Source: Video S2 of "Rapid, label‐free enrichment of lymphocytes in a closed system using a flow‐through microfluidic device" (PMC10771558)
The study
The authors build a silicone (PDMS) microfluidic device that sorts blood cells by size using controlled incremental filtration (CIF), and run human leukapheresis samples through it with a peristaltic pump. In each CIF element a central (retentate) channel is flanked by two side (filtrate) channels, separated from it by rows of filtration gaps. A little fluid is drawn off through each gap.

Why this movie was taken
It belongs to a series comparing no pulse dampener with 5, 10 and 30 mL dampeners at the device input. Here there is none. A dilute red blood cell suspension (donor species not stated, presumably human) is pumped at 5 mL/min. The image is greyscale, with no fluorescent marker mentioned. 'Separator' and 'concentrator' elements appear at different magnifications, one view at a time in the frames seen. Channels are about 140 µm deep. No clock or scale bar is visible; frame interval not stated.

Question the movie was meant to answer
How do the flow and the cells in the central and side channels behave when the pump drives the device without a dampener?

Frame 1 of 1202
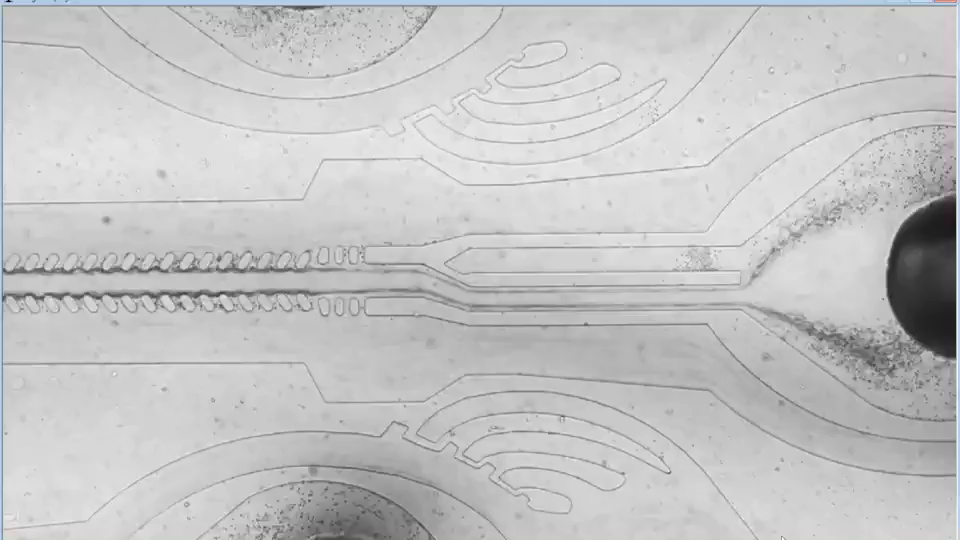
Red blood cells are being sorted here by flow and size rather than by a sieve. In each CIF element, the central retentate channel loses a little fluid through every gap between the oval posts into the two filtrate channels beside it. A cell whose centre lies within the thin layer drawn off follows it out, while a larger cell stays too far from the wall and is carried on. Red cells are deformable discs, about 8 µm across in humans, so their orientation also matters. A peristaltic pump delivers flow in pulses, and with no dampener the movie asks whether this disturbs the balance between central and side channels.

At this moment the red cells are crowded into two dense bands along the gap rows, leaving the core of the central channel nearly clear. That fits fluid withdrawal drawing cells outward while many stay in the retentate, probably in a concentrator element, though inertial migration could contribute. The bands continue beyond the posts and fan out at the round port, probably the retentate outlet, where cells resolve as separate dots, suggesting slower flow. Some cells sit among the posts, passing or lodged; the filtrate channels hold few distinct cells, though fast cells could blur away. One frame cannot show flow direction or pulsation.

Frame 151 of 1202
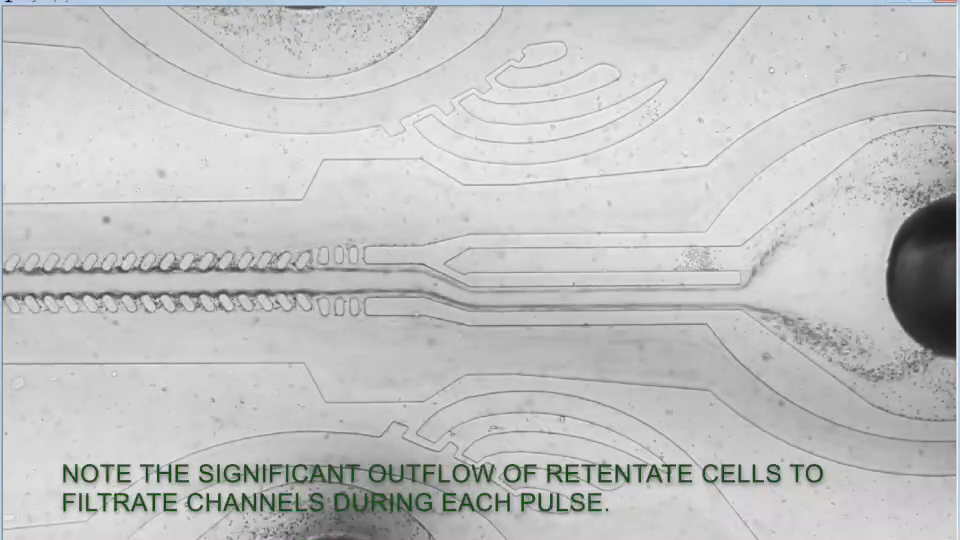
The red cells are being pushed back and forth across the boundary between retentate and filtrate, and this has now happened five times at an even spacing of about 31 frames. Each time the two bands swing away from the clear core into the gaps within a few frames, dark cell material fills the spaces between posts, and a faint streak emerges on the filtrate side of the last posts. The cells still in the outlet channel then show as separate dots, as slowed cells would, before the channel almost empties. The bands return to the inner post edges and the outlet streams and fan refill. By now the fifth recovery is under way: the streams are back while cells still crowd the gaps.

So regular a rhythm points to the pump. Probably each pulse briefly raises the fraction of fluid drawn through the gaps, so the withdrawn layer reaches cells normally retained. Elastic walls could contribute: in a related device, PDMS bulging shifts the split between outlets (PMC9376077). The authors' caption confirms a concentrator and reports outflow with each pulse.

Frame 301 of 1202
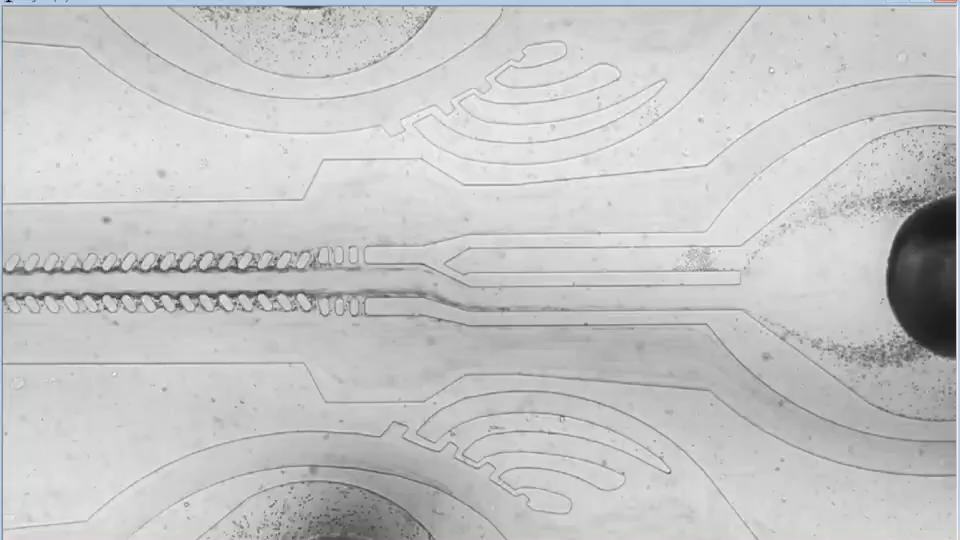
The concentrator keeps losing and regaining its red cells with every pulse: five more cycles pass at the same spacing of about 31 frames, so the leak is periodic and not a single disturbance. The cells packed along the retentate edges move into the gaps within a few frames, while sparse cells stand out in the outlet channel as separate dots, which suggests slow retentate flow. The outlet then almost empties. The bands return to the inner post edges and the outlet refills with smooth, blurred streams, as faster cells would leave. By now the fifth recovery is under way: the streams are re-entering the outlet channel, cells still fill the gaps, and the fan is sparse at its mouth because the interrupted supply has only just resumed.

This refines the earlier note: diversion accompanies slowing in the retentate outlet. Probably the central stream drops more than the filtrate flow, perhaps because elastic walls or tubing release stored fluid, so a thicker layer is withdrawn. A back-pressure surge at the outlet could look similar.

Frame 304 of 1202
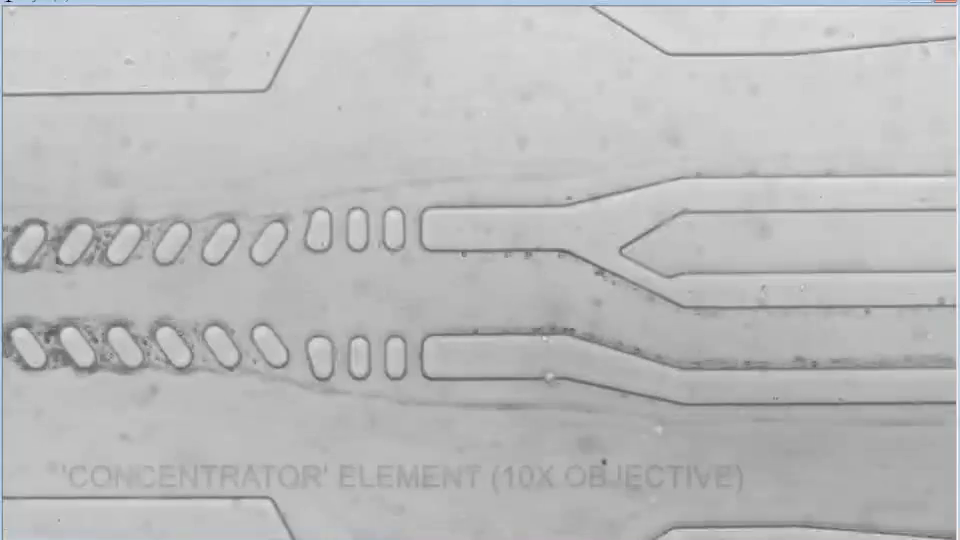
The red cells can now be seen leaving the concentrator. From the outer side of each post row a thin, smooth streak of cell material runs into the filtrate channel and continues downstream, bowing outward where that channel widens. This closer view starts a new clip, so it cannot be read as the next step of the recovery just seen. It does support the earlier suspicion that fast cells in the filtrate blur out of sight, and it strengthens the case that cells in the gaps pass through rather than only lodge there.

Red cells crowd the upstream gaps, while the last gaps are nearly clear. The retentate has lost its two dense bands, keeping scattered cells along both walls and a thin, uneven layer along one wall of the outlet channel. This resembles the diverted state, with the withdrawn layer probably thick enough to take most wall-hugging cells. The cells still resolved at the walls are probably slow or adherent. Whether recovery follows cannot be judged yet.

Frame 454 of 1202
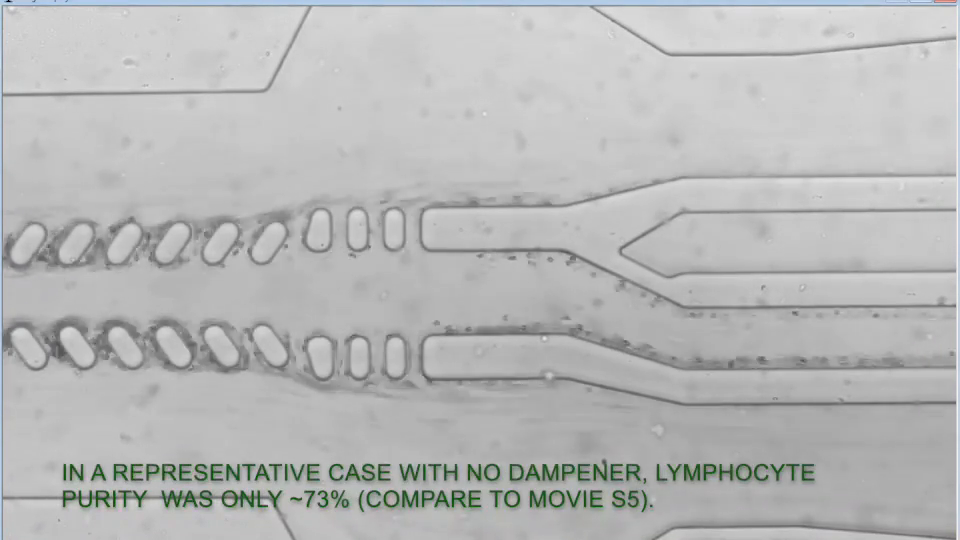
The concentrator recovers its red cells and loses them again five times in this interval, about every 31 frames, answering the question left open in the last note. In each cycle the two bands leave the inner post edges within about three to six frames. Streaks of cell material then appear outside the post rows, while cells lining the outlet walls become sharply resolved, as if the retentate had slowed, and then vanish. The bands stay away for roughly a quarter of the cycle. When they return they are thick, and the gaps are crowded with cells that clear over the next ten frames or so, leaving smooth outlet streams until the next pulse. By now the fifth loss has just begun, with grainy material outside both rows and cells dotting both outlet walls.

The fast stream thus seems to alternate between retentate and filtrate, probably as the fluid split swings with each pulse. A fluctuating withdrawn layer means a fluctuating size cutoff, which could contribute to the authors' quoted lymphocyte purity of about 73%; these red cells do not measure that directly. The clearing of most wall cells favours slow movement over adhesion.

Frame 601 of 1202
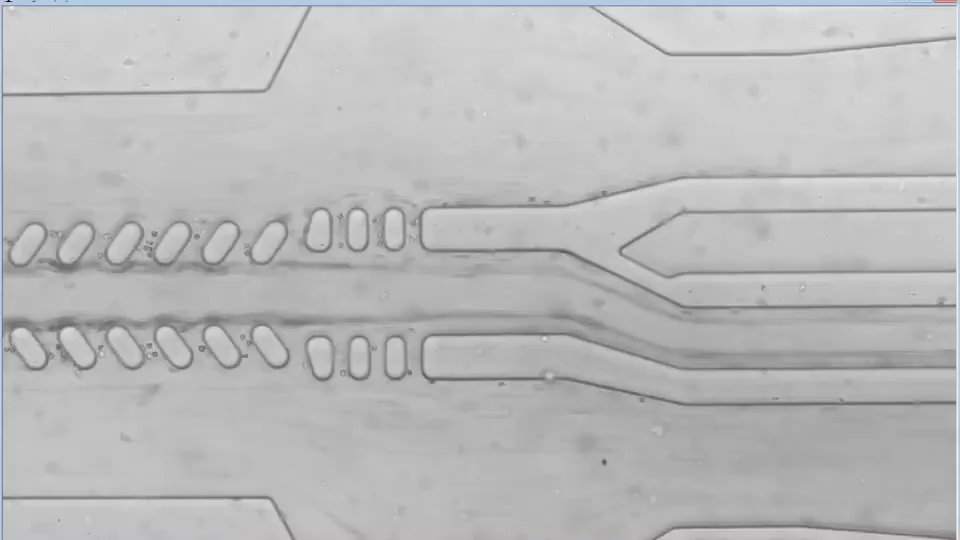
The concentrator completes the loss already under way and four more leaks and recoveries, at the same spacing of about 31 frames. Loss is abrupt: the bands vanish from the inner post edges within about three to six frames, and material emerges outside the post rows while cells dot the outlet walls. With the outlet reduced to a few wall cells, the bands stay away for roughly eight frames and then return almost as quickly. They come back thick, with separate cells crowding the gaps, and this excess clears more slowly, over ten frames or so. By now, late in a cycle, the bands are thin, the outlet streams smooth and the gaps largely clear.

The thickening probably means that cells held up during the slow phase are swept on together once retentate flow resumes. Abrupt loss and return, followed by a long steady spell, fit a brief interruption of flow, perhaps as a pump roller passes, better than a smooth oscillation. Both rows change together, favouring a shared pressure swing over local clogging. Resolved cells still lie along the filtrate walls, so some escaped cells probably linger in slow fluid there.

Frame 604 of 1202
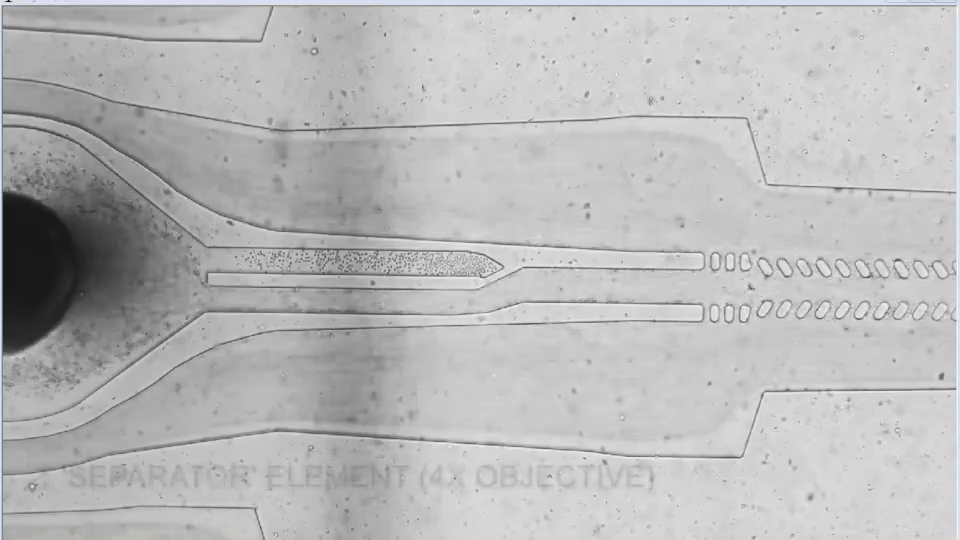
The movie now turns to the separator, so this is a new starting state and not the next step of the concentrator's cycle. Here the red cells probably leave mainly through the filtrate. Both wide side channels carry a smooth grey haze with a paler margin along the outer walls, as fast, blurred cells beside a nearly cell-free layer would look. The central channel shows no dense bands like those in the concentrator. That would suit an element meant to strip small cells from larger ones, although at this lower magnification sparse streams could be missed.

Some red cells still lie around the port, probably the retentate outlet, where they resolve individually in slow fluid. Others are packed into a blind arm beside the outlet channel, densest toward its closed tip. With no through-flow, cells there probably entered earlier and linger, so they record past delivery and not the current split. Pulsation cannot be judged from this view yet.

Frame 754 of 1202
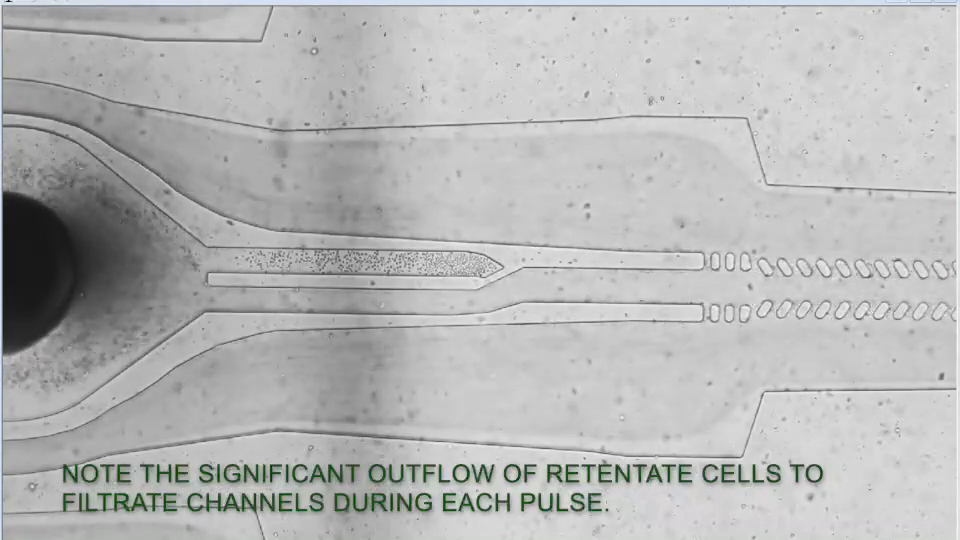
The separator also responds to the pump, and not only at its port. About every 31 frames, five times counting one already under way as the view opened, sharp red cells appear in the retentate outlet channel and a small cluster of them shows farther upstream, between the slanted posts. Within about seven frames these cells are gone. Cells moving fast would smear, so retentate flow probably stalls at each pulse. The red cells around the port sharpen into separate dots around the same moments and smear in between, and by now many are resolved again along the port's edge.

The filtrate haze follows the same rhythm, darkening slightly some ten frames after the outlet cells appear. A surge of cells drawn through the gaps is one likely reason, though a change in speed could also alter the haze. The cells in the blind arm keep much the same arrangement throughout, which supports the earlier view that they sit in stagnant fluid.

The authors' caption states that retentate cells escape to the filtrate with each pulse. That fits these changes, but at this magnification no single cell can be followed through the gaps.

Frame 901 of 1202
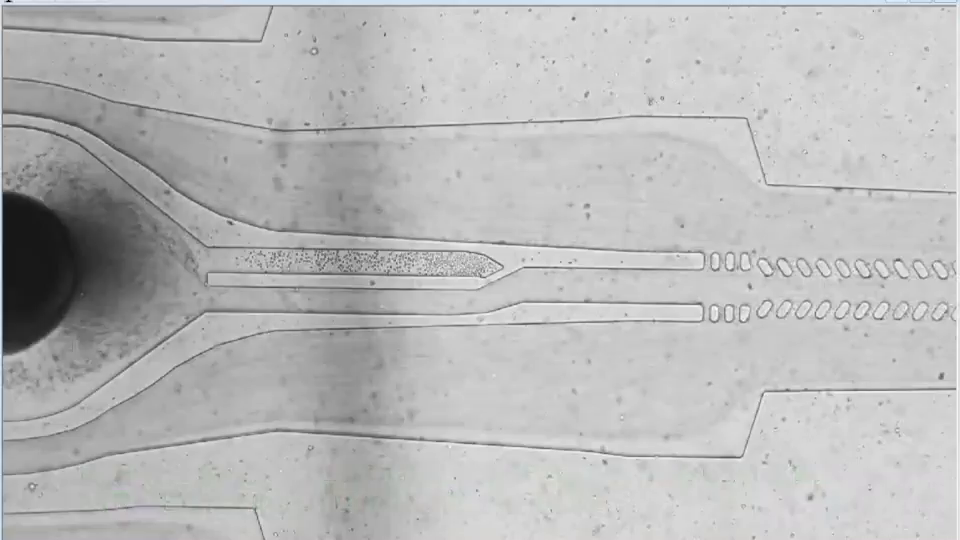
The separator shows no lasting change, but it passes through five more pulses about 31 frames apart. Early in the interval, sharp red cells fill the retentate outlet channel for a moment, and three frames later they are gone. In later cycles cells appear there again, or as a cluster between the slanted posts upstream. Retentate flow therefore probably stalls briefly with every pulse, while between pulses the cells run too fast to resolve.

Both side channels keep their haze, with faint streaks and a paler layer near the outer walls, so red cells probably keep leaving mainly through the filtrate. The haze varies in step with the pulses, darkening slightly after each stall, as a surge of cells drawn through the gaps would leave it.

By now, between pulses, the cells around the port lie less distinctly separate, some merged into grainy patches along the edge, which fits faster outflow. The cells in the blind arm barely rearrange, so that fluid stays almost isolated from the main flow. No individual cell can be followed through the gaps here, so the clearest evidence of escape remains the concentrator's.

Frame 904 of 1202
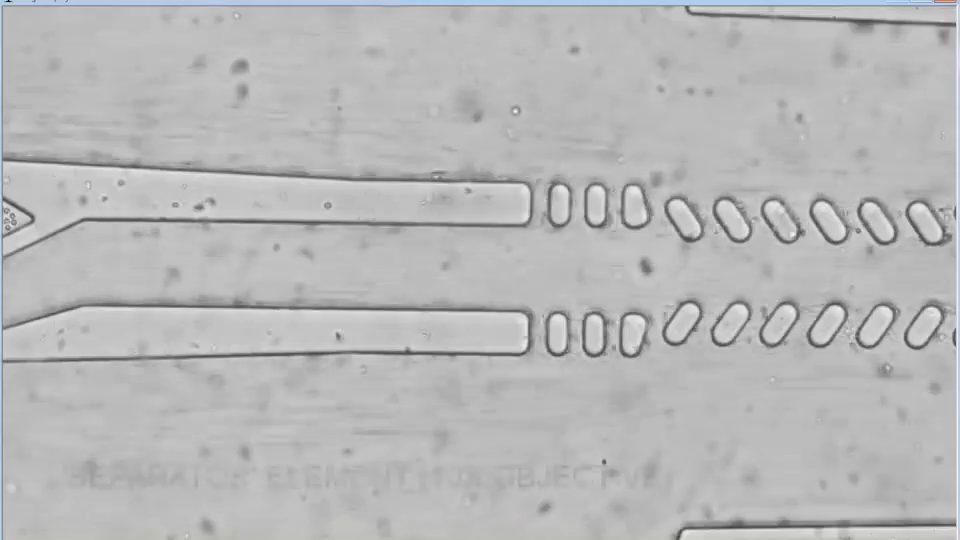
The closer view, a new clip that the fading title confirms as the separator, supports the idea that red cells leave mainly through the filtrate. Both side channels carry many fine lengthwise streaks, as individual cells drawn out by fast flow would. At the tip of the blind arm, cells in the same view resolve as small rings, consistent with red cell discs in nearly stagnant fluid. That contrast makes motion a better explanation for the filtrate streaks than poor focus or compression.

The retentate has no dense bands like the concentrator's. It carries only faint streaks, plus a thin, uneven dark layer along one wall of its outlet channel, probably a few cells that stayed with the wall-side fluid. Small specks cling to some slanted posts, perhaps lodged cells, but the gaps are not packed. Similar blurred specks lie over the solid walls, so those in the channels cannot all be counted as cells. Whether pulses alter this split cannot be judged yet.

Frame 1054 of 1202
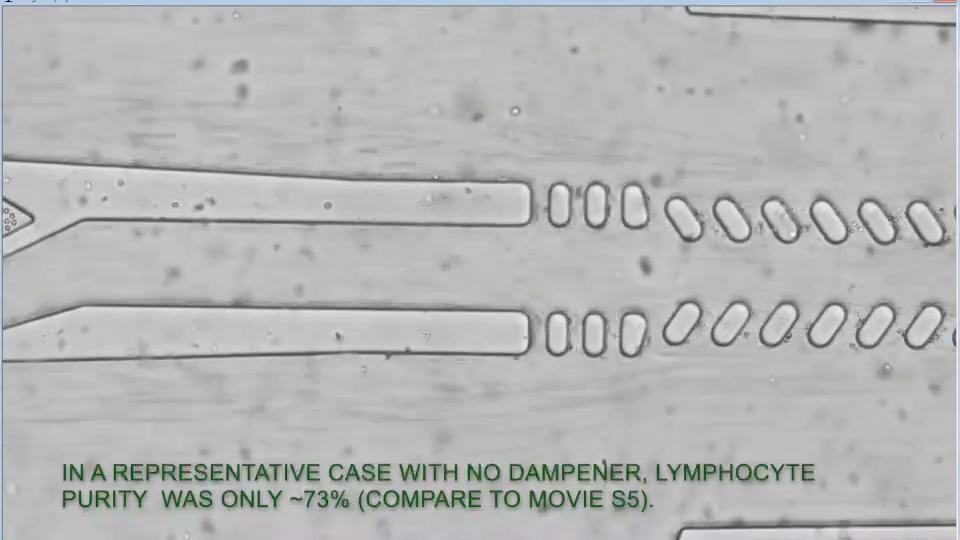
The separator's retentate flow probably stalls, and may reverse, with every pulse: five times in this interval, about 31 frames apart, sharp red cells appear where there had been only faint streaks. They first line and fill the retentate outlet channel. Within about three frames the outlet is clear again and a small cluster stands farther upstream, beside the short or the slanted posts. Resolved cells then reappear in the outlet and vanish. Cells smear when they move fast, so the sharp zone probably marks where flow is nearly still. Its shift upstream and back suggests that outlet fluid briefly runs backward and meets the oncoming stream among the posts; single cells cannot be followed between frames, so reversal remains an inference.

Some cells in the cluster are drawn out sideways, toward the gaps, which would be their way into the filtrate. The last gaps hold more cells just after each stall, and the filtrate streaks are clearest some eight frames later, as they are by now. That fits a small surge of retentate cells into the filtrate, weaker than the concentrator's. The cells in the blind arm hold their places, and a thin layer persists along the retentate outlet wall.

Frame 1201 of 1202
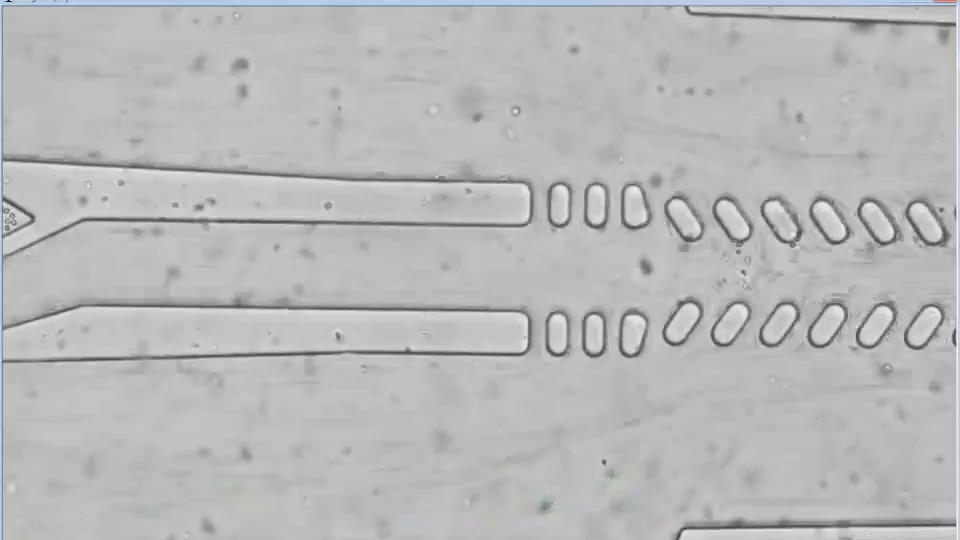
The separator repeats the same disturbance to the end: four more complete pulses, about 31 frames apart, and a fifth in progress as the movie stops. Each time, red cells become sharp in the retentate outlet, the sharp zone moves upstream to a cluster among the posts, and it then falls back and disappears. In the last frame the cluster stands between the slanted posts and the outlet is clear. This is the same spacing as the concentrator's leak, so both elements feel one pump rhythm, and a chance clump of cells can be set aside.

The last gaps follow the cycle. They are clearest around the time the cluster forms, then collect cells as it falls back, and these thin out slowly until the next pulse. Cells in the cluster lie partly blurred toward the gaps on both sides. Probably the forward stream and a brief backflow from the outlet meet there, and their fluid can leave only sideways, carrying retentate cells into the filtrate.

The filtrate streaks strengthen after each pulse, which fits such an escape, although no cell is followed all the way through. The blind-arm cells stay put. The loss looks smaller than in the concentrator, where whole bands are diverted.

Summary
Red cells travel in a central retentate channel that loses fluid through each gap between posts. Cells whose centres lie within the thin withdrawn layer follow it into the side filtrate channels, and the rest continue to the outlet. In the concentrator (frames 1–601), retained red cells form two bands at the inner post edges. About every 31 frames, roughly ten times per clip, the bands swing into the gaps within a few frames and the outlet nearly empties. Closer up (304–601), streaks of cell material emerge outside the post rows. The bands stay away for about a quarter of the cycle, return abruptly and thick, and the crowded gaps then clear more slowly.

The separator (604–901) carries a haze in both filtrate channels, probably fast red cells leaving, with no dense retentate bands. At the same spacing of about 31 frames, sharp cells appear in its retentate outlet. In close view (904–1201) this sharp zone moves upstream to a cluster among the posts and back, and the filtrate streaks strengthen afterwards. Real times are unknown.

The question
The movie answers this clearly for the concentrator and more indirectly for the separator. Without a dampener, red cells do not stay in steady streams. In the concentrator they alternate between the retentate outlet and the gaps and filtrate with every pulse (16, 109, 334, 454, 580), which fits the authors' report. In the separator each pulse probably stalls or briefly reverses the retentate outlet flow (757, 952, 1048, 1201), with cells pushed sideways toward the gaps; escape there is inferred from the filtrate streaks, not followed cell by cell. The authors' matched recordings give the control: at one concentrator post row the rhythm persists at about a quarter of the strength with a 5 mL dampener (Video S3) and is not detectable with 30 mL (Video S5). Pump phase and pressure are not shown.

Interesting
First, red cells packed into the separator's blind arm barely rearrange (604–901), even while the neighbouring outlet stalls. They probably entered earlier, by settling or during filling, and could seed carry-over between samples. I am fairly sure the fluid there is nearly stagnant, but unsure how cells arrived. Labelled cells followed by unlabelled ones, then a rinse, would test carry-over.

Second, a paler layer lines the separator's outer filtrate walls (604, 901). It may be a cell-poor layer, because fluid drawn from beside the posts enters on the inner side, or because deformable cells drift from walls. I am moderately sure it is real; lighting could contribute. Comparing normal with fixed, rigid red cells, using fluorescence profiles, would separate these causes.

Third, the separator's still zone travels upstream and back within about seven frames (1105–1111). I think outlet fluid flows backward and meets the oncoming stream, which could return already sorted cells to the gaps. I am fairly confident of the stall, less so of reversal. High-speed tracking, or labelled cells placed only in the outlet, would test it; a haemolysis assay would show whether repeated stopping harms cells.

